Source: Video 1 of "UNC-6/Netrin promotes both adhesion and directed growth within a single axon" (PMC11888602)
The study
The authors film axons growing in living, levamisole-anaesthetised C. elegans larvae and test what the secreted guidance cue UNC-6/Netrin and its receptor UNC-40/DCC do in this growth. PDE is a neuron born after hatching, whose axon grows out at the L2 larval stage; its target is the ventral nerve cord.

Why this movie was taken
To compare PDE axon outgrowth in a wild-type animal and an unc-6(ev400) null mutant, side by side. The greyscale signal should be Plin-32::mCherry-PH, a membrane marker used to label PDE; neighbouring cells (PVD neuron, PDE sheath and socket glia) are also labelled. The panels carry no genotype names; from the caption order, left is probably wild-type and right the mutant. Ventral is probably down. Spinning-disk confocal, one image every 3 min; the printed clock runs from 0 to 114 min. Scale bar 5 µm. Cyan (left) and red (right) circles are added annotations that the paper does not explain; they may mark the growing tip.

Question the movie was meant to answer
How do the shape, position and direction of the growing PDE axon change over time in each animal, and do the two differ?

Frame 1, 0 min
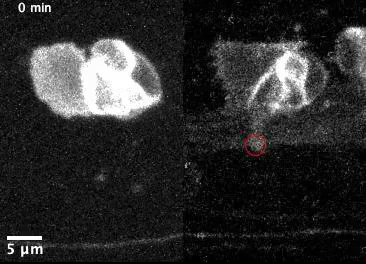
PDE is a sensory neuron born after hatching in the posterior lateral body wall. At L2 it sends an axon ventrally along the epidermis to the nerve cord. The mCherry-PH marker coats plasma membranes, so it outlines PDE together with its neighbours, PVD and the sheath and socket glia, which crowd against it. In other work, ventral cells secrete UNC-6/Netrin, and UNC-40/DCC on the neuron responds by organising actin and membrane protrusion. This comparison asks what the growing axon loses without UNC-6: its outgrowth, its ventral direction, or the stability of that direction.

Both neurons are at an early stage. In the presumed wild type, the cells form a compact cluster with a smooth ventral edge, and no axon is detectable in the roughly 18 µm between it and a thin longitudinal process, probably part of the ventral cord. An axon hidden within the saturated cluster cannot be excluded.

In the presumed mutant, a faint extension seems to leave the ventral side of the cluster and end at the circled spot about 5 µm below. If this is PDE's axon, some ventral outgrowth can start without UNC-6. The two animals may therefore not be at the same stage, and clock time alone would be a poor basis for comparing them.

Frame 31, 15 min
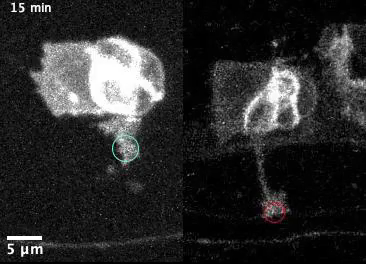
The wild-type PDE now breaks its symmetry: a small point appears on the cluster's ventral edge at 9 min, becomes a bright bud by 12, and at 15 is a broad, faint protrusion whose thin tip lies about 6–7 µm out. The tip gained roughly 4–5 µm in the last 3 min. Such a wide base suggests spreading, actin-driven membrane that has not yet narrowed into a shaft.

The presumed mutant confirms that its faint extension was an axon: it lengthens into a thin ventral shaft with a swollen growth cone. UNC-6 is therefore not needed here for starting outgrowth or heading roughly ventrally, so other cues or PDE's own polarity must suffice. Its tip advances about 3 µm per image at first, then slows and stops by 12–15 min, beside a faint longitudinal line and 3–4 µm short of the brighter process. The growth cone may be meeting a tissue boundary or another process, or merely pausing. So far the circles roughly follow the tips.

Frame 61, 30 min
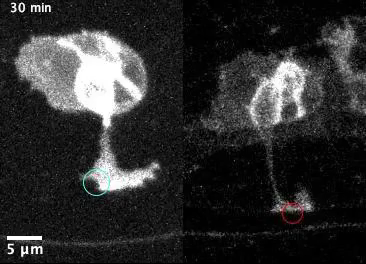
The wild-type growth cone first drives ventrally, then turns its protrusion sideways. Its front gains most of its ground by 21 min, then holds from about 24 min, 7–8 µm short of the cord process. Behind it, the broad base narrows into a shaft, as expected when lateral membrane is withdrawn. By 30 min one longitudinal arm reaches about 7–8 µm from the shaft. Because the arm grows while ventral advance stalls, actin assembly is probably redirected, perhaps by a tissue boundary such as the muscle edge. The circle sits opposite this arm, so it does not mark the longest protrusion.

The mutant growth cone also makes no ventral progress. It flattens both ways along the faint longitudinal line by 24–27 min, then one end raises a dorsal lobe. Sideways spreading thus occurs in both animals and cannot by itself be the UNC-6 defect; what matters is whether ventral growth resumes.

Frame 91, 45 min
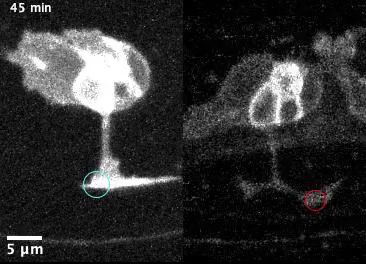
The two growth cones now diverge: the wild-type one keeps its ventral position while spreading along a straight front, whereas the mutant loses ground and forks. The wild-type arm's upturned end straightens by 33–36 min. The arm then lengthens to about 11 µm, to the edge of the field, while a much shorter opposite point appears. The shaft sheds small side protrusions and narrows, yet the front stays 7–8 µm from the cord process. This persistent flat edge favours a physical boundary. In other work, C. elegans VD growth cones have a complex interaction with muscle as they grow past its attachments to epidermis and cuticle (PMC11760026), and are described as flattening into an "anvil" before a finger crosses; no finger has crossed here.

The mutant growth cone pulls back from its ventral limit after 36 min. By 42 min the shaft ends at a fork. At 45 a new, roughly 5 µm branch points one way, and the older branch runs the other way into the growth cone, whose swelling lies about 5–6 µm out and sends a dorsal spike farther, to about 10 µm. The circled tip is about 1.5 µm farther from the cord. UNC-6 probably helps retain ventrally directed protrusion, though one animal per genotype cannot establish this.

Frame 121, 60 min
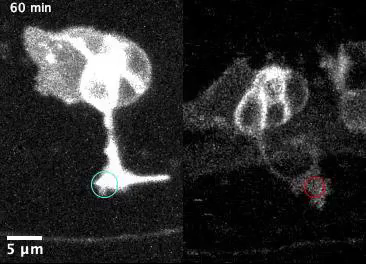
Both axons discard part of their sideways growth, but only the wild-type growth cone holds its ventral ground. Its long arm retracts from about 11 µm to about 9 µm by 48 min, then to roughly 8 µm, and thins. The shaft and growth-cone base thicken, and the flat ventral edge becomes uneven: a small bump appears beneath the shaft at 54 min, and a second, about 1.5 µm long, near the short arm's end at 57. Both have shrunk by 60. Membrane and actin growth may be shifting back toward the cord, but these bumps come and go within one or two images and neither is yet a finger crossing the boundary.

The mutant resolves its fork by withdrawing one branch, lost by 54 min, so the shaft now bends into the survivor. That growth cone raises a dorsal lobe, and its center retreats to about 8 µm from the cord process, from 5 µm at 45 min. The faint arc above it may be a dorsal process or an overlying epidermal edge. A ventral lobe appears at 60 min, so without UNC-6 ventral protrusion still occurs; whether it can last is not yet shown.

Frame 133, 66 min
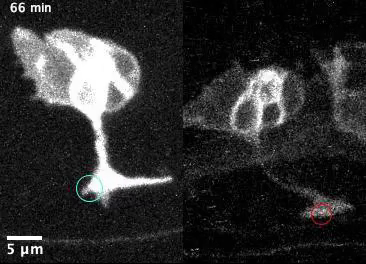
The wild-type growth cone starts to concentrate protrusion toward the cord. A point emerges directly beneath the shaft at 63 min, beside rather than at the place of the bump seen near the short arm at 57, and by 66 lengthens into a faint, tapering point about 2 µm past the 60 min edge, now 4–5 µm from the cord process. This could be the first finger to cross the front, as membrane and actin growth outweigh whatever held it, but it is still small. The growth cone has not abandoned sideways growth: the long arm persists and measures nearly 10 µm by 66 min, partly because the shaft and cell body shift away from its tip.

The mutant growth cone regains the ground it lost. Its center advances about 3.5 µm ventrally, almost all by 63 min, while its dorsal protrusion shrinks to a spike and disappears. It then stalls about 4.5 µm from the cord process and flattens longitudinally, near its earlier limit, which supports a shared boundary. The shaft now runs obliquely. Ventral protrusion can thus consolidate into advance here without UNC-6.

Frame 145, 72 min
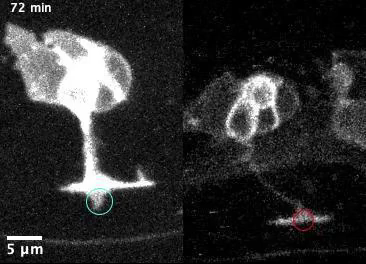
The wild-type growth cone now keeps ventral and sideways protrusion going together. The ventral finger persists and broadens from a tapering point into a blunt lobe nearly 2 µm wide, but its tip gains only about 0.5 µm and lies 4.5 µm from the cord process. Widening before lengthening suggests that membrane and actin are consolidating this foothold, probably beyond the boundary. The front behind it flattens again: the short arm straightens and extends to about 4 µm, opposite the 8–9 µm long arm, which sprouts a dorsal spike at 72 min. Crossing has therefore not yet suppressed protrusion elsewhere.

The mutant growth cone collapses its wedge into a thin longitudinal bar, spreading from about 7 to 9–10 µm, mostly by 69 min, while staying about 4.6 µm from its cord process. This strengthens the boundary reading. Both growth cones now resemble anvils, but only the wild-type one bears a ventral lobe; UNC-6 may help such a lobe form or last, though staging could also explain the difference.

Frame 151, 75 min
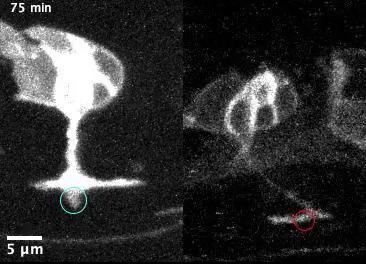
The wild-type growth cone puts its new growth sideways while its ventral lobe only holds on. From the shaft, the short arm lengthens from about 4 to 6 µm and the long arm from about 9 to 10 µm, and the dorsal spike is gone. The lobe stays about 4.5 µm from the cord process. Its persistence suggests stabilized membrane and actin rather than a passing spike, but it has not become the dominant protrusion. The shaft straightens so that its lower end lies directly above the lobe, but the cells shift by more than 2 µm between these images, so this need not mean that the lobe anchors the shaft.

The mutant growth cone remains a longitudinal bar about 9–10 µm long, with no clear gain toward the cord and no ventral lobe. Its shaft seems to join the bar about 2 µm nearer one end, so membrane may be redistributing along the same front. Both axons therefore still behave as if stalled at a boundary, and only the wild-type one maintains a ventral foothold.

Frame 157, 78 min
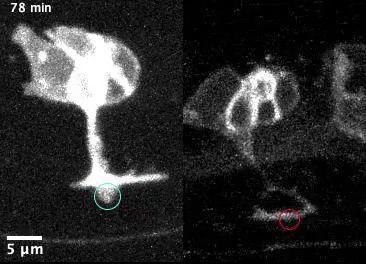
The wild-type growth cone trims its sideways growth but does not yet turn this into advance. Measured from the shaft, its short arm withdraws from about 6 to 4 µm, undoing the previous gain, while the long arm holds near 10 µm. The ventral lobe survives but gains no ground, its tip about 5 µm from the cord process. The lobe now sits about 1 µm toward the long arm, and the lower shaft slants that way. Membrane may be flowing toward that side, but the cells also shift by several micrometres, so pulling or tilt could contribute.

The mutant growth cone slides along its front rather than crossing it. Its bar moves about 2 µm longitudinally, to lie more nearly beneath the cell body, while the cell body barely moves. It remains 4–5 µm from the cord, and now meets the shaft at one end. The shaft bows into a kink, suggesting slack or a changing attachment. Lateral dynamics thus continue without UNC-6, still with no ventral lobe.

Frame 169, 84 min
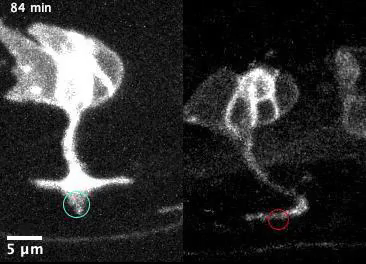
The wild-type growth cone resumes ventral advance without giving up its sideways arms. Its lobe lengthens at both steps, gaining just over 1 µm relative to the flat front and narrowing toward its tip, now about 3.5 µm from the cord process. This strengthens the finger-crossing interpretation. Measured from the shaft, the long arm shortens from about 10 to 8–9 µm, while the short arm grows from about 4 to 6 µm, mostly after 81 min. Membrane and actin may be redistributed between the arms, although the shaft's shift toward the short arm accounts for some of this evening out.

The mutant growth cone still explores along its front. By 81 min its bar slides about another 1 µm beneath the cell body, continuing the earlier slide, then moves most of that distance back by 84. It remains about 9 µm long and just over 4 µm from the cord process. The shaft's kink straightens into an oblique line meeting the bar at a hooked elbow. Protrusive activity thus persists without UNC-6, but no ventral lobe consolidates here.

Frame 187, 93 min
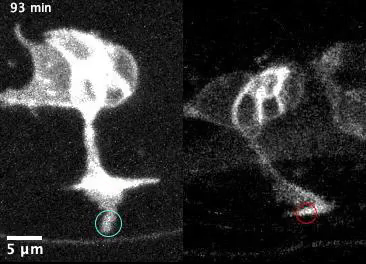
The wild-type growth cone now commits most of its growth to the cord. Its ventral lobe lengthens at every step, fastest after 90 min. It gains about 2.5 µm relative to the front and ends just over 1 µm from the cord process. The short arm withdraws from about 6 to 4 µm, mostly by 90 min, while the long arm stays near 9 µm. The lobe's base thickens into a wedge, so membrane, and probably actin, is now feeding the finger. This supports crossing of the presumed boundary, and shows that the crossing does not require losing both arms.

The mutant growth cone reshapes and relocates without advancing. Its trailing bar shortens after 87 min, and membrane fills the elbow to make a triangular growth cone about 6–7 µm wide. Its far edge moves about 4 µm longitudinally, more than the cell body shifts, yet it stays about 4.5 µm from the cord. Without UNC-6, substantial protrusion continues here but is not focused ventrally; staging could still contribute.

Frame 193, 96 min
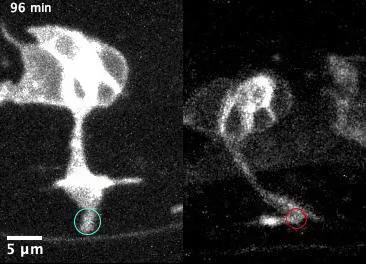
The wild-type growth cone pauses just short of the cord while more membrane fills the finger behind its tip. Its ventral lobe stays about 1 µm from the cord process and gains little relative to the front, so the fast advance before 93 min has slowed. The wedge at its base becomes brighter and extends farther into the lobe, suggesting that membrane is consolidating behind the lead. The long arm keeps its 9–10 µm reach but thins beyond its swollen base, and the short arm remains under 4 µm. Membrane may be leaving the distal long arm for the finger. A small swelling appears midway along the shaft, possibly membrane in transit.

The mutant growth cone collapses its triangle back into a longitudinal form. The sheet narrows into a thin shaft, while a bright trailing arm reaches back beneath the cell body, making the bar about 9 µm long, or nearly 12 µm with its faint tail. It stays about 4 µm from the cord process. Without UNC-6, its protrusion continues to redistribute sideways, with no ventral lobe.

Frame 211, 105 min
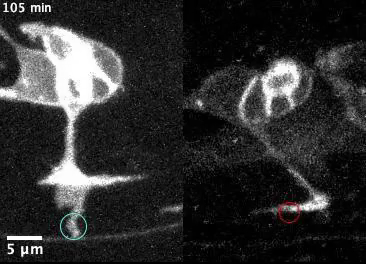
The wild-type growth cone brings its finger up to the cord. The finger makes little headway until 102 min, then by 105 its tip lies within blur of the cord process, so contact is likely but unproven. Behind it, the wedge broadens into a thin sheet about 4.5 µm wide, from one side of which the finger continues. Membrane is therefore building up beyond the presumed boundary. As the shaft slims, some may come from there. The arms are not being sacrificed: the long one shortens to about 8 µm at 102, then regrows to over 10 and thickens, while the short one gains about 1 µm.

The mutant growth cone tries the opposite longitudinal direction and abandons it. A faint branch extends past the elbow to about 7 µm, its end turned dorsally by 102 min, but is gone by 105, when signal is concentrated in the elbow and trailing bar. A faint ventral spur, only about 1.5 µm long, also shows beneath the elbow by 105. The bar remains 4–5 µm from the cord. Without UNC-6, large protrusions still form, but none here has built a ventral finger.

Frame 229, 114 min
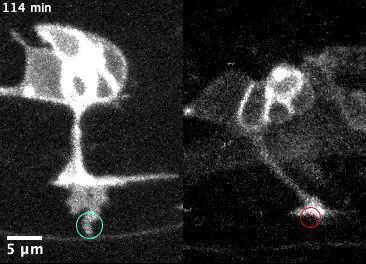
The wild-type axon holds its finger at the cord while membrane fills in behind it. The sheet beyond the presumed boundary widens from about 4.5 to 6 µm, and the tip stays within about 1 µm of the cord process without clearly merging. Ventral success still does not silence sideways growth: the long arm extends from over 10 to about 14 µm, mostly in the first and last steps, while the short arm loses about 1 µm. A dorsal spike at the growth-cone base lasts only one image, at 111.

The mutant growth cone withdraws its trailing bar as a small opposite branch returns at 108. The bar then shrinks from about 10 to 7 µm, leaving a bright center where the shaft joins, still 4–5 µm from the cord. Lost membrane probably gathers there.

Both axons thus started ventrally and spread along a front, about 8 µm from the cord in the wild type and 4–5 µm in the mutant, but only the wild type built a lasting finger. UNC-6 probably stabilizes ventral protrusion rather than enabling protrusion itself; one animal each, unmatched in stage, cannot prove this.

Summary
PDE sends its axon ventrally by building and withdrawing membrane protrusions, probably driven by actin; in other work, UNC-6/Netrin acts on this through UNC-40/DCC. The presumed wild-type neuron buds at 9–12 min, and its growth cone drives ventrally, then stalls from about 24 min roughly 8 µm from the cord process. There it spreads into long longitudinal arms, probably along a tissue boundary. Small ventral bumps come and go at 54–60 min; a new point beneath the shaft at 63 becomes a finger by 66 and a blunt lobe by 72. The lobe holds, advances again from 81, fastest after 90, and ends within about 1 µm of the cord process by 105. Membrane fills in behind it as a widening sheet until 114.

The presumed unc-6 mutant already seems to have a short ventral axon at 0 min. Its growth cone stops by 12–15, forks by 42–45, retreats by 57 and recovers by 63. It then spreads, slides and reshapes 4–5 µm from the cord process, ending as a compact growth cone on an oblique shaft.

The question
The movie answers the question partly. It clearly shows how each axon changes. Both first grow ventrally (15 min) and both spread sideways at a front (45 and 75 min). Only the wild-type growth cone then builds a lasting ventral finger (75, 93, 114 min), on a shaft that stays nearly straight. The mutant shaft becomes oblique, and its protrusions keep shifting without settling ventrally (45, 75, 93, 114 min); a ventral spur at 105 reaches only about 1.5 µm.

The axons therefore differ, mainly in whether ventral protrusion lasts. Whether loss of UNC-6 causes this is not settled: there is one animal each, stages are unmatched, genotypes are inferred from caption order (the circle style on the presumed mutant matches the paper's other mutant movies), and the mutant might cross later.

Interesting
1. Both growth cones flatten before reaching the cord, about 8 µm from it in the wild type and 4–5 µm in the mutant. They may meet a physical boundary such as the muscle edge (moderately sure; the different distances could reflect anatomy or different boundaries). Labelling muscle, epidermis and basement membrane in the same movies would test this.

2. The wild-type long arm reaches about 14 µm at 114 min, after the finger has reached the cord. Ventral success may not suppress competing protrusions, at least at first (sure of the arm, unsure of the meaning). Filming longer, with actin and UNC-40 reporters, would show whether the arm is later withdrawn; a PDE-only label would confirm its owner.

3. The mutant growth cone regains about 3.5 µm ventrally by 63 min. Another cue may preserve ventral bias without UNC-6, perhaps SLT-1/Slit, which repels axons ventrally from dorsal muscle, though its loss alone barely affects PDE (PMC3680500) (sure of the recovery, speculative on the cue). In the paper's one unc-6; slt-1 movie, PDE still sends processes ventrally but withdraws them: the longest, about 10 µm at 108 min, is roughly halved by 117. That leaves room for further cues or PDE's own polarity. Comparing retreat and recovery in many unc-6 and unc-6; slt-1 animals would test it.

